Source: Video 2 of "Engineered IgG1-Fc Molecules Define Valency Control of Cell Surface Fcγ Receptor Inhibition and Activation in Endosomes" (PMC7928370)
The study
The authors use engineered molecules carrying a set number of IgG1 Fc domains to ask how the number of Fcγ receptors bound together affects receptor signalling in human monocytic THP-1 cells and in macrophages.

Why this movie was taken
It follows PentX, a molecule with five Fc domains, in a living THP-1 cell expressing Syk-mScarlet. Syk is a kinase that docks on phosphorylated, activated Fcγ receptors. According to the methods, undifferentiated cells on poly-L-lysine-coated glass were given PentX-AF488 (100 µg/ml) for 5 min before imaging and, because they adhere poorly, were not washed, so PentX stayed in the medium. Spinning disk confocal, 35–37°C. Three panels, left to right: PentX-AF488 (grey), Syk-mScarlet (grey), overlay with PentX green and Syk magenta; overlap appears white. 50 frames, stated as 0.292 s apart (about 14 s); exact time after PentX addition is not given. Scale bar 5 µm.

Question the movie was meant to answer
Where are PentX and Syk in the cell, how do their distributions relate, and do they change over time?

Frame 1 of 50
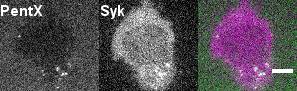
This THP-1 monocyte has already gathered some bound PentX into a few clusters, and Syk has joined several of them. Monocytes sense IgG through Fcγ receptors, which signal weakly until a multivalent ligand holds several together. From other work, Src-family kinases then phosphorylate the receptors' ITAM tyrosines, and Syk docks there through its paired SH2 domains, becomes active and passes the signal on (PMC10868801). PentX, with five Fc domains, could in principle bridge up to five receptors.

Most Syk is still a diffuse cytosolic reserve, dimmer over a broad rounded region in the cell body that is probably the nucleus. Unbound PentX fills the medium, and the thick cell body stands out as a dark shape because it excludes it. The narrower lobe at one end is only partly dark, probably because it is thinner and medium contributes to the optical slice, although dim ligand on or in its membranes would look the same. PentX spots crowd into this lobe, and the brightest coincide with Syk spots, consistent with phosphorylated receptors recruiting the kinase there. A lone PentX spot near the opposite edge of the body has no obvious Syk partner.

PentX forms no continuous rim at the surface, and many spots lie inside the cell outline. They may be early endosomes carrying receptors still signalling, but in a thin lobe seen in one optical plane they could equally be patches or folds of the surface membrane. The coming seconds will test whether PentX and Syk stay together and move as units.

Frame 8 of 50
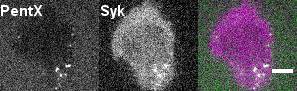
Syk stays with the PentX clusters as they shift slightly over these two seconds, which supports the kinase being docked on the receptor assemblies rather than meeting them by chance. In the narrow lobe, the three main PentX sites each keep a matching Syk concentration. Single Syk molecules could still be exchanging with the cytosol, since a steady spot shows only that binding sites remain occupied.

The clusters are being rearranged locally. The one nearest the lobe's side becomes brighter and elongated, and Syk is clear there too. Two clusters may be meeting, or more of one may have drifted into the optical plane. The neighbouring close pair shifts apart slightly, a short jostling movement rather than directed transport.

Two faint PentX spots also become visible along the cell body's edge on that same side and persist. They are probably small receptor clusters at or just beneath the membrane, newly in focus or newly assembled; Syk enrichment there is not clear above the cytosolic pool.

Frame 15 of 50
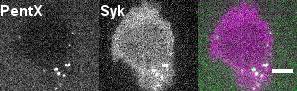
Syk stays with the main PentX clusters as they rearrange, so the receptor assemblies continue to offer docking sites while they move. At the side of the narrow lobe, the elongated PentX signal now resolves into two adjacent spots under a compact bar of Syk. The two have therefore not fused, as I had thought they might; they could be neighbouring vesicles or two receptor patches on one membrane. Syk stands out more sharply there from early in the interval, without a matching rise in PentX. That could reflect more occupied docking sites, although a small focus change is not excluded.

In the neighbouring group, the middle cluster edges toward its brighter partner while the smaller one becomes distinct, leaving three in a slanting row. These shifts of about half a micron over two seconds still look like local jostling. In the last frames a faint PentX spot with some Syk also appears between this row and the lobe's tip.

A faint PentX spot near the lobe's opposite margin has persisted since the start. Syk there is raised above the surrounding lobe cytosol on average, to a little under half the level at the main clusters, so docking also reaches a small assembly.

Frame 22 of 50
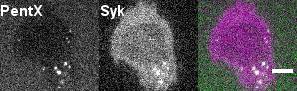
Syk follows the PentX clusters as they separate, stronger evidence for coupling than overlap at stationary sites. At the side of the narrow lobe, the adjacent PentX pair swings, briefly looks almost like one compact spot, then resolves into a brighter and a dimmer spot about a micron apart. Syk's bar shortens in step and ends as two spots, so each assembly probably carries its own docked kinase. Two independently moving vesicles fit this well, but I cannot tell which spot was which through the overlap.

The smallest member of the slanting row fades in both PentX and Syk over about a second, while its middle neighbour brightens in both. A joint fade suggests it left the optical plane rather than losing only its Syk.

Nearer the lobe's tip, Syk forms a strong spot over rather faint PentX, so the two signals are not in fixed proportion; Syk docking per ligand may differ between clusters. The small PentX spots along the cell body's edge shift slightly. Averaged over these two seconds, Syk at both is modestly higher than along the neighbouring margin, which suggests that small peripheral clusters recruit some kinase too. The lone spot on the opposite side shows at most a trace, so recruitment is uneven among small clusters.

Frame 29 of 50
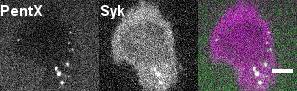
Syk docks on a small peripheral PentX cluster too. A third PentX spot appears along the cell body's edge near the lobe and persists, probably a receptor cluster coming into focus, and a Syk spot sits with it at about half the enrichment of the main clusters. At the other two edge spots Syk is weak or not separable from the cytosolic signal.

The lobe itself is changing shape: its flank pushes outward by more than a micron and puts out a small pointed projection, so the main assemblies sit in a region of active membrane movement. Actin-driven protrusion or cytoplasmic pressure could do this.

Within the lobe, the brightest PentX pair stays together and Syk remains over it. At the lobe's side, the dimmer member of the separated pair fades, and Syk then falls by about half over the remaining spot while its PentX falls much less. Docking sites there may be becoming fewer, through dephosphorylation for example, but a small focus difference is not excluded.

Nearer the tip, PentX becomes compact and roughly twice as bright without a matching Syk rise. The Syk-rich appearance was therefore temporary. Syk is close to the top of the display range there, which could hide some further recruitment, so I would not read this as less docking per ligand.

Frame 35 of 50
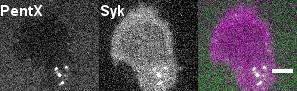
Syk follows a PentX cluster through a change of shape: near the lobe's tip, compact PentX stretches into a slanted bar over the last second, and Syk takes on a matching slant. This suggests that docking sites are spread along the whole assembly, which could be a deforming endosome, two neighbouring vesicles separating or a tilting membrane patch.

At the lobe's side, Syk is again distinct over the PentX spot by the end. Its earlier weakening was therefore temporary, and I no longer see good evidence for lasting loss of docking sites there.

Along the cell body's edge, the lowest small cluster keeps its clear Syk spot and the uppermost shows a weaker one, supporting docking at peripheral clusters. All three edge clusters then drop out nearly together, and the lone spot on the opposite side fades too. At the same time the narrow extension at the end opposite the lobe thins, and the cell body's cross-section begins to shrink while the lobe's keeps widening. Such synchrony across the cell points to a small focus or cell-height change, perhaps with cytoplasm shifting toward the lobe, rather than simultaneous receptor release or uptake. The lobe clusters remain bright.

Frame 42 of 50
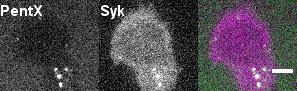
Syk stays docked as the PentX assembly near the lobe's tip changes orientation. The slanted bar shortens to a compact spot within about a second, and Syk shortens with it; both then lengthen slightly again, now along the lobe's axis. A single elongated endosome or membrane patch that turns would look like this, as would two closely spaced vesicles realigning, so the two readings remain open.

The small peripheral clusters were not lost. The lone PentX spot on the opposite side returns and is brightest near the end of the interval, while faint spots reappear along the cell body's edge. This supports movement through the optical plane rather than release or uptake, though their recovery is uneven. The extension opposite the lobe, in contrast, is gone from the imaged plane: either the cell withdrew it or it lifted out of focus. The body's cross-section goes on shrinking slowly as the lobe's grows.

At the lobe's side, PentX persists while Syk weakens again in the last half-second, staying only modestly above the surrounding cytosol. Having seen it recover once, I would not call this lasting undocking. In macrophages, Syk intensity at IgG-bound receptor clusters oscillates while IgG stays constant, suggesting repeated phosphorylation and dephosphorylation (PMC4789268). The brightest cluster keeps its Syk throughout.

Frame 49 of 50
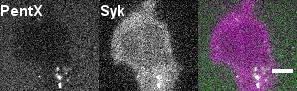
The monocyte re-extends a protrusion from the end opposite the PentX-rich lobe, at the site where an extension was visible before. Cytosolic Syk fills it within about half a second, and it then widens over the next second or so. Such speed suggests a bleb, driven by cytoplasmic pressure, and THP-1 cells do bleb in suspension (PMC10635396), but a ruffle or the earlier projection swinging back into focus is possible. No bright PentX–Syk cluster enters it, although one small PentX spot stays near its base, so nothing ties it to the main receptor assemblies.

The lone PentX spot on the opposite side travels steadily along the cell margin toward the lobe, roughly two microns in under two seconds, then fades. The edge cluster across the cell barely moves, so cell drift does not explain this. Motor-driven transport of an endosome is plausible; this exceeds the jostling seen earlier.

At the lobe's side, the PentX pair separates and its inner member loses more than half its signal, with Syk there low as well. Ligand and kinase falling together fit a cluster leaving the plane at least as well as undocking. Syk remains on the brightest cluster and on the tip cluster, which stretches along the lobe's axis. A small PentX spot becomes visible at the lobe's other margin, perhaps with weak Syk.

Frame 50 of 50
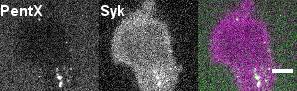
The PentX–Syk assemblies hold through this last third of a second. PentX stays in the brightest and tip clusters of the lobe, and Syk remains enriched over both, though less sharply than a frame earlier, a difference within its usual flicker. The brightest cluster's smaller neighbour, toward the cell body, becomes clearly dimmer in PentX and keeps only weak Syk. A joint weakening again suggests drift out of the optical plane. The protrusion persists, still filled with cytosolic Syk and without a bright cluster inside.

Small PentX spots are distinct near the protrusion's base and along the cell body's edge, while the one at the lobe's other margin weakens. These are probably peripheral receptor clusters or vesicles crossing the optical plane; one frame cannot show assembly, uptake or release.

Across the 14 seconds, this cell keeps Syk at its main PentX clusters while they jostle and change shape, consistent with sustained docking on phosphorylated receptors. Most Syk remains cytosolic, and Syk at small clusters ranges from moderate to barely detectable. Overlap alone cannot show kinase activity, molecular exchange, or whether the clusters are endosomes or surface patches.

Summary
IgG-bound Fcγ receptors signal when a multivalent ligand holds several together. From other work, Src-family kinases then phosphorylate their ITAMs and Syk docks there (PMC10868801). In this THP-1 monocyte, PentX had already gathered into clusters, mostly in one narrow lobe, with Syk enriched at several (0 s). Most Syk stayed cytosolic.

From 2 to 6 s, Syk followed the lobe clusters as they jostled; at the lobe's side, a Syk bar over two adjacent PentX spots (4.1 s) became two spots as they separated (6.1 s). Near the tip, PentX and Syk stretched together by about 10 s, shortened within roughly a second, then lengthened along the lobe's axis. From about 6 s the lobe widened and put out a small side projection, while the cell body's cross-section shrank slightly from about 9 s. Small peripheral PentX clusters came and went, probably through the optical plane, with Syk ranging from moderate to barely detectable. An extension opposite the lobe disappeared at about 9–11 s and a Syk-filled protrusion returned there from 12.5 s, while a lone PentX spot moved about 2 µm along the margin. Syk remained at the brightest and tip clusters to the end (14.3 s).

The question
Partly answered. PentX is concentrated in discrete clusters, mainly in the lobe, while unbound PentX fills the medium. Syk is mostly cytosolic but enriched at the main PentX clusters (frames 1, 15, 29, 42, 50). Their distributions do change: clusters shift and deform, and Syk moves with them (frames 15–22 and 29–42), usually within about a quarter of a micron, which supports docking better than static overlap does. The coupling is not uniform: Syk is moderate at one edge cluster (frames 27–33), weaker at others, and fluctuates at the lobe's side.

One plane cannot distinguish endosomes from surface patches, and Syk does not decide it: in human monocytes, blocking Src or Syk leaves uptake of small immune complexes intact (PMC4166898). Initial recruitment came before frame 1. One cell without a matched low-valency control cannot show that five Fc domains are required; the companion movies of rFc and PentX use TIRF, where Syk is only marginally raised at the spots of either ligand.

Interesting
1. The main assemblies sit in one lobe, which itself widens. Receptors or endosomes may be gathered at a cell pole, perhaps a uropod-like rear. The companion cell given a larger multimer also has its brightest ligand–Syk patch on one lobe. The asymmetry is clear in this plane, its cause a guess. Volumetric imaging of many cells with uropod and endosome markers, with and without actin or microtubule inhibitors, would test this.

2. At the lobe's side, Syk falls to about half between 7 and 8 s while PentX falls much less, recovers around 10 s, and weakens again from about 11.7 s; PentX itself fades after about 13 s. Docking sites may turn over through phosphatases, as Syk oscillations at steady IgG clusters suggest in macrophages (PMC4789268), but focus changes could contribute, so confidence is low. Fast volumetric imaging with phosphatase inhibition would test this; photobleaching single clusters would measure Syk exchange.

3. The protrusion opposite the lobe carries cytosolic Syk but no bright cluster. It is present early, lost from the plane and back within about three seconds, so it could be a bleb, a ruffle, or a projection moving through focus. Confidence is low to moderate. Membrane and actin markers, myosin inhibition and ligand-free controls would show its nature and whether PentX matters.

